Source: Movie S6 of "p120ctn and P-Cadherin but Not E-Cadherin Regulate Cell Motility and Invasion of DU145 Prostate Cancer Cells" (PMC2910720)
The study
The authors use siRNA to deplete p120-catenin (p120ctn), a protein that binds cadherins at adherens junctions, and other junction proteins in cultured human epithelial cells, and test what this does to cell-cell adhesion, migration and invasion.

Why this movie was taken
It is the p120ctn siRNA condition of a scratch-wound assay on DU145 human prostate cancer cells; a separate movie (Movie S5) shows cells given control siRNA. About 56 h after transfection, a confluent monolayer was wounded with a pipette tip and filmed at 37°C and 5% CO2. Single panel, phase contrast, no fluorescent marker; the cell-free strip in the first frame is the scratch. One image every 10 min; the printed clock (h:min:s) runs from 00:00:00 to 17:00:00, although the text gives 16 h of filming. Scale bar 50 µm. The matching figure legend names p120ctn siRNA (2); the movie caption does not say which siRNA was used.

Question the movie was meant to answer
How do cells treated with p120ctn siRNA behave and move after a monolayer is scratched?

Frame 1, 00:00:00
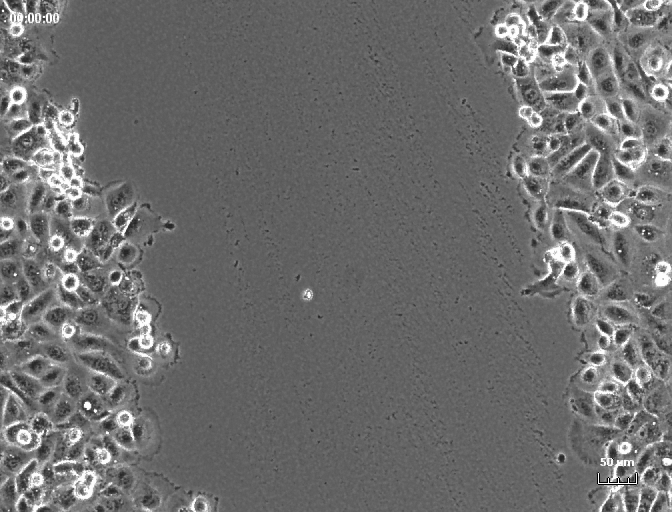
These are DU145 prostate cancer cells, an epithelial line that grows as a sheet. In epithelia generally, neighbours are held together by cadherins, whose tails bind catenins: β- and α-catenin link them to actin, while p120ctn shields cadherin from endocytosis and also tunes Rho-family GTPases. A scratch frees one side of the edge cells, which normally extend Rac-driven, actin-rich lamellipodia and crawl into the space, pulling followers through their junctions. With p120ctn depleted, the test is whether the cells still advance as a sheet or lose contact and move singly, and how well they crawl.

At the start, the wound is open, roughly 450–600 µm across and almost free of cells. Behind both margins the cells remain packed and mostly in contact, so depletion has not dispersed the monolayer, although phase contrast shows neither p120ctn nor cadherin levels. Some edge cells have already spread thin, flat lamellae with dark, ruffled rims into the gap, so they have begun responding to the free edge. The clusters of rounded, refractile cells at the margin were probably damaged or loosened by the tip; scattered round cells deeper in the sheet could be dividing, dying or weakly attached. One frame cannot show migration.

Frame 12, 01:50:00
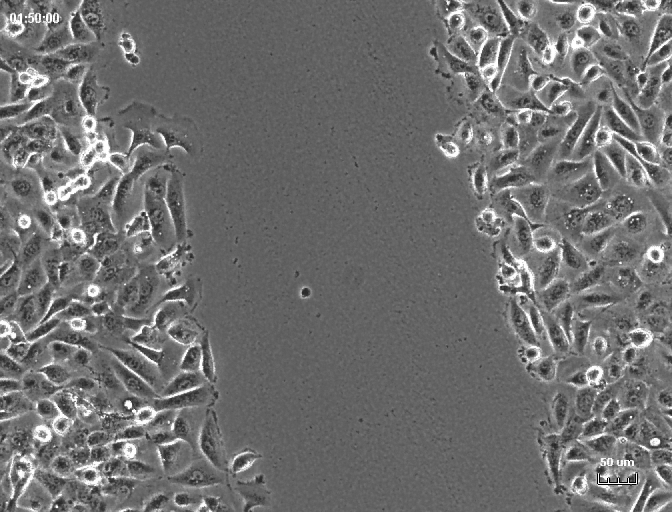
Both margins are crawling into the wound: the gap has narrowed from about 460–590 µm to 320–430 µm, so each front advanced roughly 70 µm, near 38 µm/h. Under two hours is too short for proliferation to explain this; edge cells are spreading and migrating, probably by Rac-driven actin assembly at the front and myosin-driven retraction behind.

The fronts move mostly as loose sheets, but one cell already leaves. Near the top of the left margin it stretches into the gap by 00:50, is free by about 01:10, and then rounds up and blebs alone. Lower down, a cell pulls ahead on a thin trailing tether around 1 h, then the margin catches up with it. Other leaders on the left change shape within tens of minutes: two spread broad, fan-shaped lamellae pointing partly along the wound, while others stretch parallel to it, so polarity is not uniformly forward. Such separations suggest weak or labile contacts, as expected if p120ctn loss destabilises cadherin. They are not specific, however: in the control movie one edge cell also stands alone in the gap at this time. Some rounded edge clusters have thinned out.

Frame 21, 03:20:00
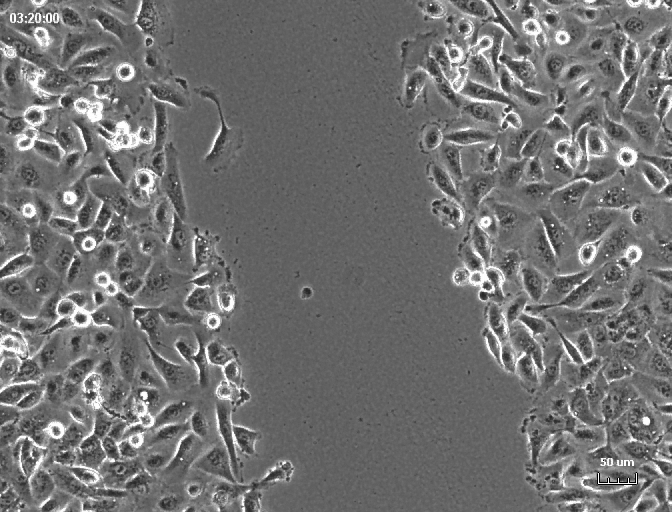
The wound keeps closing, but unevenly, and a second cell has left the sheet. The gap is now roughly 285–355 µm, so most of the closure still comes from crawling. The front advances most near the upper part of the wound, where right-margin cells spread broad lamellae. It nearly stalls along the left margin where elongated cells lie parallel to the edge, probably because they are not polarised forward.

Of the two fan-shaped leaders on the left, one separates between 02:00 and 02:10, forms a crescent with its lamella facing the gap, then stretches out a long tail as it turns along the wound. It keeps its own front and rear without visible contact. The cell that had left earlier, near the top of the same margin, spreads again by about 02:10 and the sheet reaches it by about 02:50, so its separation was brief. Both cases fit labile junctions, as expected if p120ctn loss lets cadherin be internalised, but most neighbours remain together.

Some left-edge cells round up, through retraction, loosening or mitosis. Deeper in the sheet, one round cell becomes a pair, probably by dividing.

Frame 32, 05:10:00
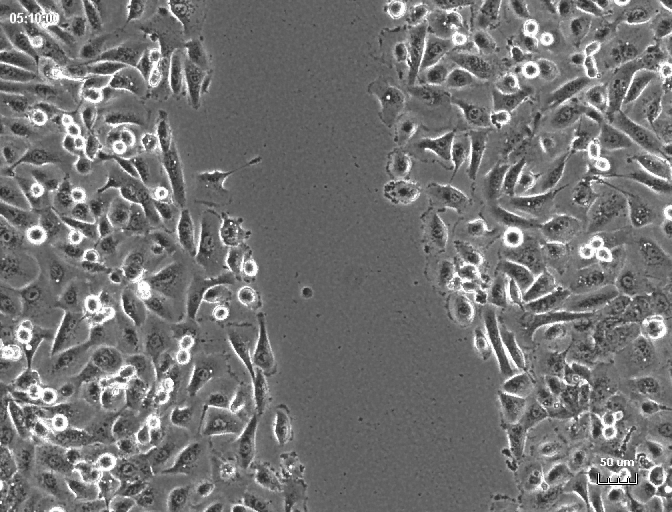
The sheet keeps closing the wound by crawling: the gap is now about 210–270 µm, down from 285–335 µm, so each front averages near 20 µm/h. The upper right margin advances faster, led by cells with broad, ruffled lamellae, while the lower right lags.

The lower left margin also gains ground although its outermost cells lie end to end along the edge. Parallel orientation alone therefore does not explain stalling, which weakens my earlier guess; cells behind may be pushing or sliding past.

The detached leader stays motile, but not wholly out of touch. At about 03:40 its tail has thinned to a fine thread whose tip ends at a protrusion of a sheet cell, and it is withdrawn over the next 30 min. From about 04:10 its lamella already points along the wound and back toward the sheet, and by 04:50 a thin new tail stretches into the gap. Without contact on one side to suppress protrusion, its polarity probably drifts. Farther down the same margin, another cell now appears largely separate, again consistent with labile junctions.

Behind the left front, a rounded cell becomes a pair by 04:50, probably by mitosis, but such divisions are too few to drive closure.

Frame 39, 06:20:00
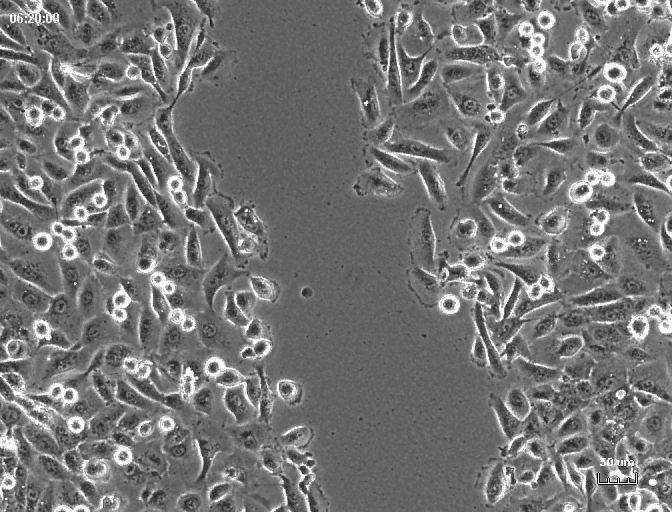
Both sheets keep crawling into the wound, and the cell that had broken away rejoins its neighbours. The gap is now roughly 160–260 µm; each front averages about 15–20 µm/h overall, with the least gain on the lower right.

The detached leader retracts its tail by about 05:30, meets the left margin, and by 06:00 lies elongated against it, then extends a lamella into the gap again. Its separation was therefore reversible: the cell had not switched permanently to solitary migration. Contacts that break and re-form would fit reduced, but not absent, cadherin adhesion. Farther down the same margin, a rounded cell now sits just ahead of its neighbours.

On the right front, a blebbing edge cell flattens into a broad lamella by 06:00, probably trading contractile blebs for actin-driven protrusion. Below it, an elongated edge cell rounds into a smooth sphere between 05:40 and 05:50, perhaps for mitosis. Some small round pairs in the sheet stay unspread for much of the interval, so loosely attached cells, and not only divisions, probably contribute to them.

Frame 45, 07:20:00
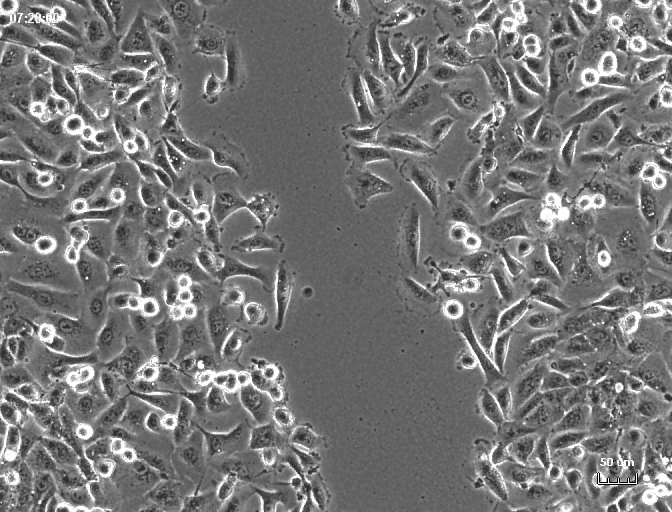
The fronts keep crawling, but the left margin loosens as it advances. The gap is now roughly 85–250 µm, narrowest in the upper half; the lower half gains little.

Near the top of the left margin, edge cells pull free of a stretched neighbour around 07:00 and become a small group bordering bare substrate behind them. Farther down, a refractile edge cell elongates by 06:40, and by 07:20 is a spindle standing ahead of its neighbours with no visible contact. On the right, an elongated leader also has open space behind it. Traction by leaders probably exceeds what their junctions hold, as expected if p120ctn loss leaves less cadherin at the surface, though the control must decide.

Behind the left front, rounded cells gather into a row and a clump of four without spreading during the hour. This strengthens the view that many are loosely attached or dying cells, not just mitoses.

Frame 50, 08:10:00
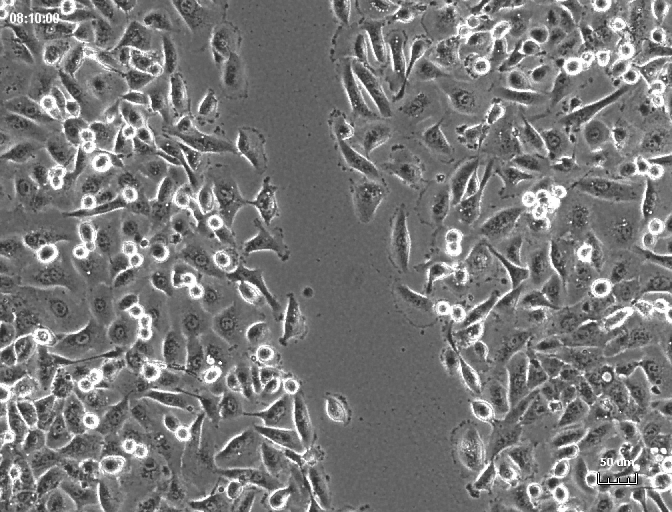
Both fronts are still crawling, and another cell leaves the sheet. The gap is now roughly 80–200 µm. The lower right margin, which had lagged, gains ground as a refractile edge cell spreads into a broad, ruffled lamella, probably by renewed actin-driven protrusion.

On the lower left, an edge cell leads its neighbours by 07:40 and is free by 07:50. It ends about 40 µm farther into the gap, still compact with a thin lamellar rim. So detachment takes only tens of minutes, as expected of labile junctions after p120ctn loss. The isolated spindle instead shortens, spreads toward the wound and is nearly or actually touched by a neighbour's process, so separation again looks reversible.

The right-edge sphere that rounded near 05:50 elongates at 07:30 and is two cells by 07:40. That rounding was therefore mitotic, and lasted about 1 h 50 min. Behind the left front, the clump of four breaks up and its cells shift without spreading, which supports loose attachment. Several cells in the row lower down, however, flatten by 08:10, so the row as a whole was not dying.

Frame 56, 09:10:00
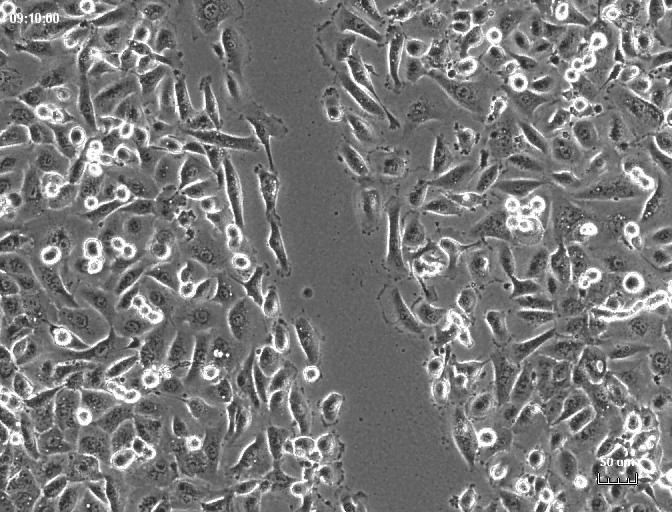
Both fronts keep crawling, narrowing the gap to roughly 50–160 µm counting the foremost cells, but the leaders keep losing contact with the followers behind them. On the upper left margin, leaders stretch along the wound and by about 08:50 form an end-to-end chain, with bare substrate separating much of it from the sheet. They still touch at their tips, so cohesion is partial, perhaps residual cadherin adhesion. On the upper right, a compact cell becomes largely separate ahead of its neighbours.

The cell that broke free on the lower left hardly advances; the margin nearly catches up with it. Detachment therefore does not make a cell a faster invader, perhaps because its polarity is weak. Nearby, elongated edge cells give way to a rounded, refractile cluster by 08:50, probably through contraction.

At the right front, the two daughters of the recent edge-cell division spread by about 08:50. Behind it, another round pair separates by about 08:20 and flattens by 08:40, probably daughters too, whereas a larger clump rearranges without spreading, consistent with loose attachment.

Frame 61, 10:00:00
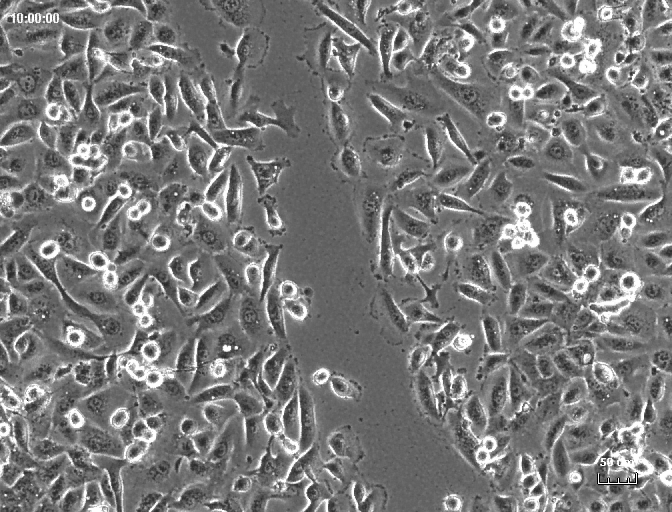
Both fronts keep crawling, but the chain of leaders on the upper left breaks up. The gap is now roughly 40–125 µm counting the foremost cells. The chain's lower link opens between 09:10 and 09:20 as the middle cell contracts into a compact, then angular body with several ruffled corners. The upper link draws out into a fine thread that holds until about 09:50 and is gone by 10:00, while the top leader fans a lamella into the wound. The lowest cell shortens by 09:50, and by 10:00 its new tip nearly touches the middle cell again. The chain was therefore a set of transient contacts, as labile junctions would predict, although the thread could also be a matrix-bound retraction fibre.

Farther down, a spindle-shaped edge cell seems to let go of the small round cell at its lower end after 09:50 and recoil into a compact body, probably by actomyosin contraction. It ends beside another rounded cell, so that pair need not be a division. The free lower-left cell moves farther into the gap, so its stall was temporary.

Behind the right front, the large clump still does not spread, consistent with loose attachment.

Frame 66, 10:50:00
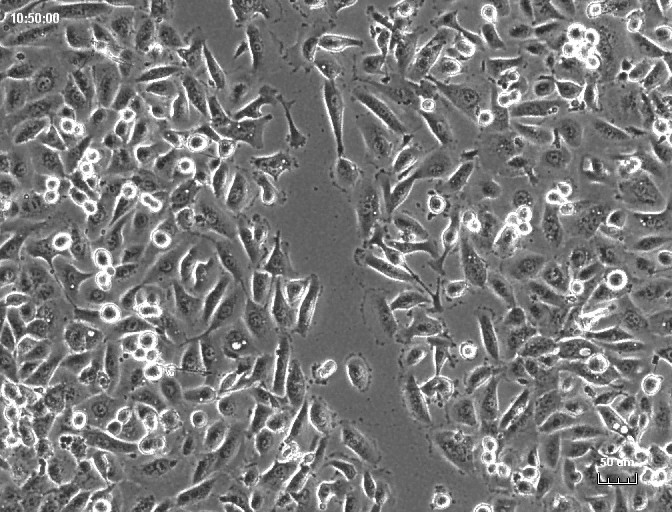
Both fronts keep crawling, leaving a gap of roughly 25–120 µm, and several left-edge cells that had rounded up or separated recover. The compact edge cell and its rounded neighbour begin spreading by about 10:20, then elongate and join a tight row at the margin, so the earlier contraction was reversible. The middle and lowest cells of the former chain regroup as the margin catches up. Because the lowest retreats, the gap does not narrow there.

The right front shows contacts under strain. One leader stretches along the wound, joined to the next cell by a thin process. Farther down, an edge cell trails a straight tether to a star-shaped follower across bare substrate. Some adhesion therefore probably persists despite depletion, though matrix-bound retraction tails could look similar.

The free lower-left cell leaves its small round companion and spreads a rim on most sides, which fits weak polarity. Behind the right front, two cells seem to leave the large clump by 10:20 and stay rounded, supporting loose attachment.

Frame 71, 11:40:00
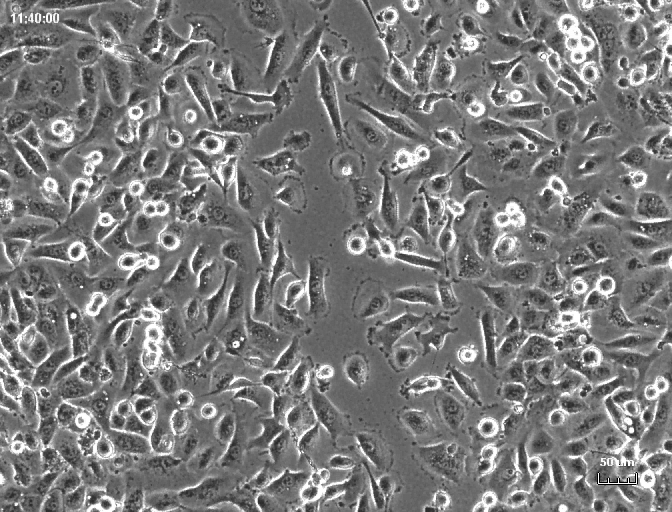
The fronts now nearly make contact near the top of the wound. From about 11:00 an elongated right-front cell spreads a lamella obliquely across a space of about 40 µm, while below it a left leader stretches crosswise and fans its front toward it, so the two sides end side by side with only a narrow space between them. Elsewhere about 25–90 µm stays open. Such proximity does not yet show that cadherin junctions are forming.

On the right, the strained tether to the star-shaped follower lasts until about 11:20 and is gone by 11:30, as the edge cells at its front end round up. Actomyosin contraction probably pulled it off a weak junction or matrix attachment. By contrast, the stretched leader keeps its thin process close to its lower neighbour, which rounds up around 11:10 and then spreads a lamella almost all round.

On the left, a compact edge cell fans a lamella into the gap, but the free lower-left cell hardly moves, again consistent with weak polarity.

Deeper in the left sheet, a round cell becomes a pair between 11:00 and 11:10, probably by mitosis, while the nearby clump only rearranges.

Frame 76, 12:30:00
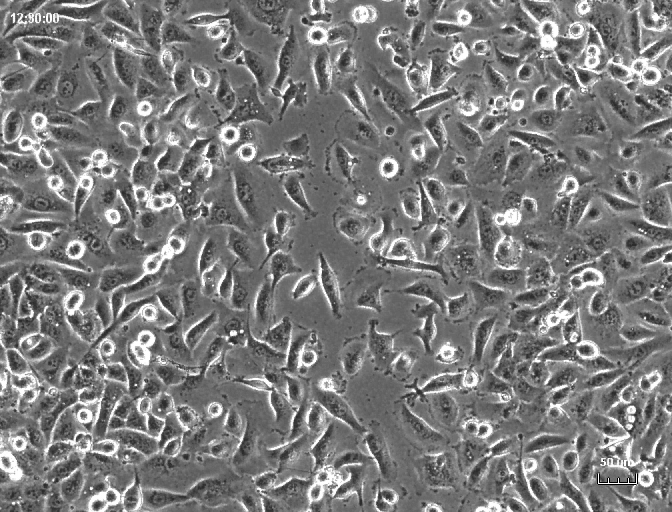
The fronts keep closing the wound, leaving about 20–100 µm open, but cells meeting across it do not zip together. Between 12:00 and 12:10 the near-contact at the top is undone. The right-front cell that reached across is replaced by a sphere at its rear end, so it probably rounded up there. Beside it, the long stretched leader, over 100 µm with its thin process, recoils to about 55 µm and lets go of its lower neighbour. Such speed points to actomyosin contraction against weak attachments, as labile cadherin would predict, though the rounding could be mitotic. The crosswise left leader then draws in its tail and is compact by 12:30.

Lower down, an elongated left-edge cell leaves its row by about 12:10 and stands in the gap as a spindle. The free lower-left cell ends beside an advancing cell of the right front, touching or nearly so, making a new bridge.

A rounded right-edge cell at the old tether's front end spreads by 12:20, so its rounding was reversible. Behind the left front, an edge cell rounds up by 12:10. Deeper, a refractile pair lines up with a third round cell by 12:00, so such groups can form by aggregation as well as division.

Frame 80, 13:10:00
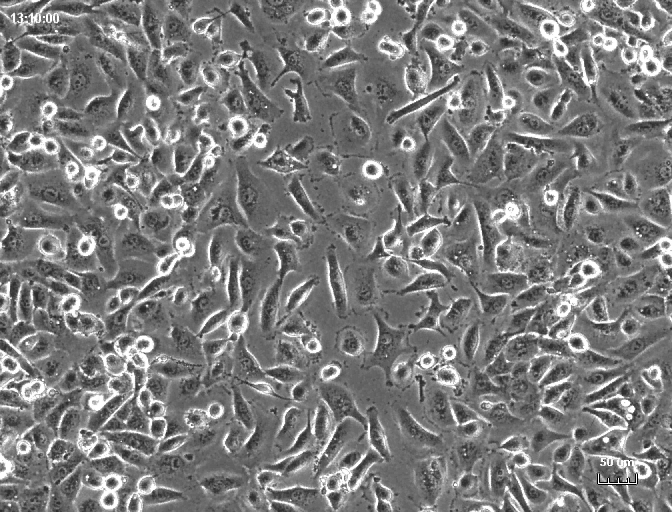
Both fronts keep crawling, leaving open spaces of up to roughly 60 µm, and more cells meet across the wound without sealing it. A right-front cell comes to lie against or beside the compact left-edge cell, and lower down the isolated spindle ends within about 10 µm of a right-front cell, though bare substrate persists behind it. The free lower-left cell gains little from the contact suspected earlier: it becomes rounder, rimmed on most sides, with a narrow space beside its neighbour. This again fits labile junctions, though the control must decide.

Near the upper right front, one cell stretches from about 65 to 100 µm as its wound-facing end advances and its rear holds, probably because rear adhesions release slowly. Lower right, an elongated edge cell pulls back and rounds up, leaving a small dark fragment ahead.

Deep in the left sheet, one round cell flattens by 13:10, while the lined-up trio rearranges and partly overlaps, supporting loose attachment.

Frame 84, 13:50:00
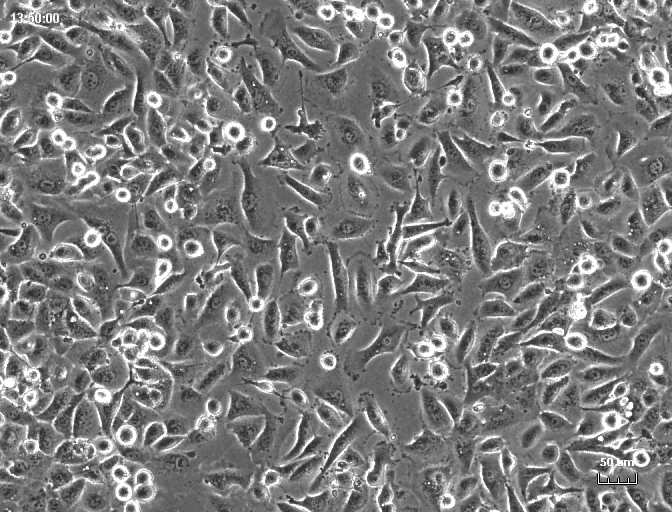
The wound stays patchily open, with spaces still up to about 50-60 µm, as many cells in the gap now crawl along it or change shape instead of closing it. Near the top, a compact leader moves its body about 30 µm along the wound, spreads a ruffled front and, by 13:50, trails a thin tail of about 50 µm. The stretched upper-right cell shortens its body toward its wound-facing end, also leaving a fine tail. This supports slow rear release; myosin probably pulls the body forward while old adhesions hold, although such a tail could also be a residual cell-cell tether.

Lower down, the isolated spindle and the opposing right-front cell align side by side, yet a narrow space remains visible, so contact still does not become a seal. The free lower-left cell turns compact and angular, probably by retraction. A left-edge cell also contracts from elongated to round.

Behind the left front, a large round cell seems to become a pair by 13:30, probably by mitosis.

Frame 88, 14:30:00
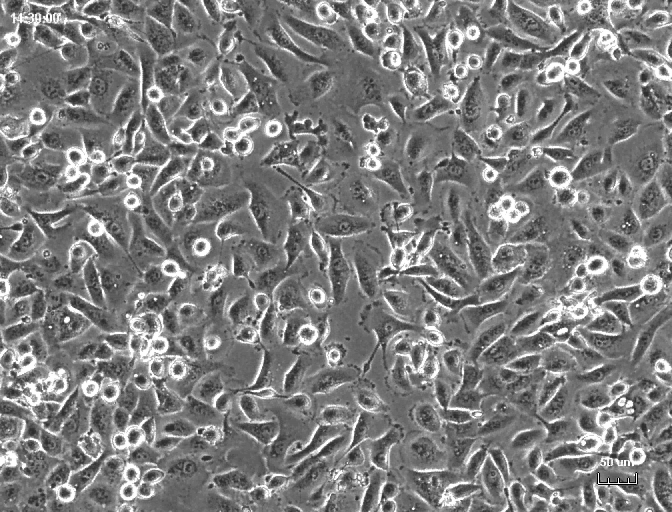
Cells keep moving, but much of the movement is along the wound or within the sheet, so spaces of up to about 60 µm remain. A new hole opens behind the lower left front from about 14:10: a spread cell there pulls toward the wound into a crescent, leaving roughly 50 µm of bare substrate. Neighbours that do not hold together under traction fit weak junctions after p120ctn loss.

A lower right-front cell reverses its polarity. Until about 14:00 its broad front points down the gap; from 14:10 that end narrows into a tail of about 50 µm, while a new ruffled lamella spreads at the opposite side and the body moves toward it. So the old front becomes the rear within about half an hour, again suggesting weakly fixed polarity. The compact upper leader has lost its tail by 14:30. The two side-by-side spindles still do not seal.

An oval refractile cell in the gap, round since about 11:50, becomes a stacked pair by 14:20, probably by a mitosis that took some 2.5 h. On the right front, several spiky cells contract into a refractile cluster.

Deeper left, flattened cells round up beside the clump, and a shrunken dark cell becomes a blebbing sphere, perhaps dying.

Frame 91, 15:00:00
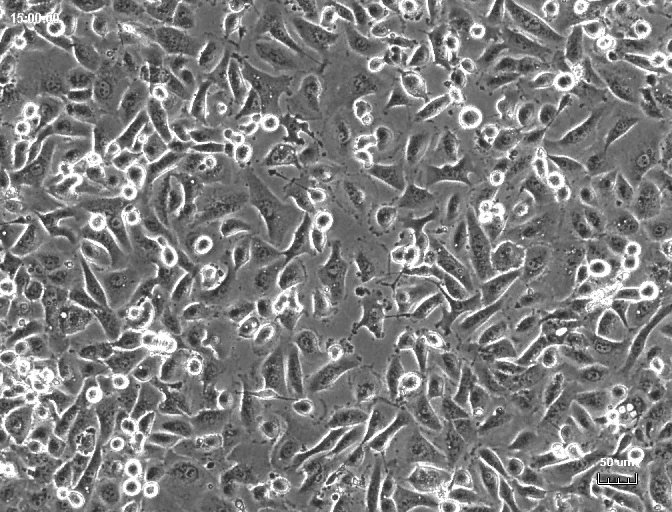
The wound loses ground locally, because cells that had reached across it shorten or round up about as readily as others advance. An elongated cell lying crosswise in the gap, its far end close to the right front, still spans it at 14:50. By 15:00 it has become a round, refractile body at the left margin, leaving roughly 60 µm of bare substrate. Rounding for mitosis and contractile recoil from weak attachments would look alike at this point. The two side-by-side spindles also separate as the right one shortens.

The lower right-front leader pulls in its broad lamella and becomes compact and angular, still trailing a straight process of about 70–80 µm toward its followers, either a retraction tail or a strained cell-cell contact. Two rounded gap cells spread or elongate again, while left-edge neighbours contract.

Near the upper right front, a spread cell starts rounding by 14:40 and is a large sphere by 14:50, probably entering mitosis.

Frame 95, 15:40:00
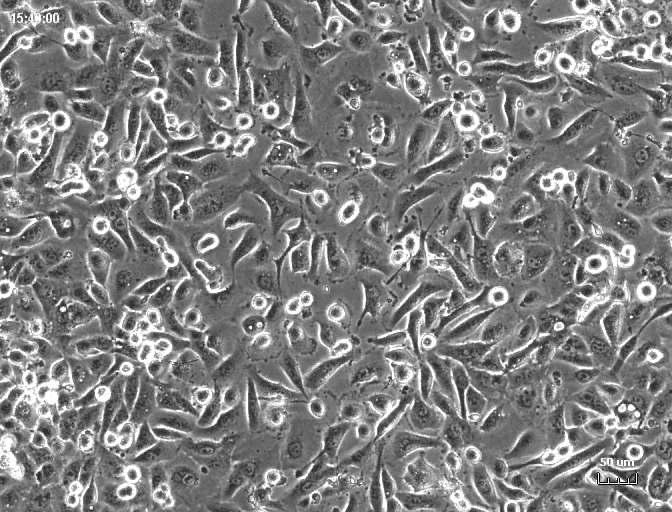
The wound stays patchily open, as cells crossing it keep shortening and rounding about as fast as others spread, leaving spaces of up to about 60 µm. A left-front spindle, roughly 95 µm long at 15:10, pulls up to about 50 µm by 15:20 and settles beside other compact cells, opening bare substrate below them. Just beyond that space, another elongated cell becomes a sphere by 15:30, by detachment or mitosis.

The lower right-front leader loses its process by 15:20, then lengthens along the wound and narrows by 15:40. Its link to followers, whether junction or retraction tail, was therefore temporary. Higher on that front, two angular cells become spindles slanting toward the gap, still with space between them.

The round body that formed at the left margin stays refractile for 40 minutes, drifts into the gap and turns oval by 15:40, which favours mitotic rounding over contractile recoil. The large sphere near the upper right front has not divided yet.

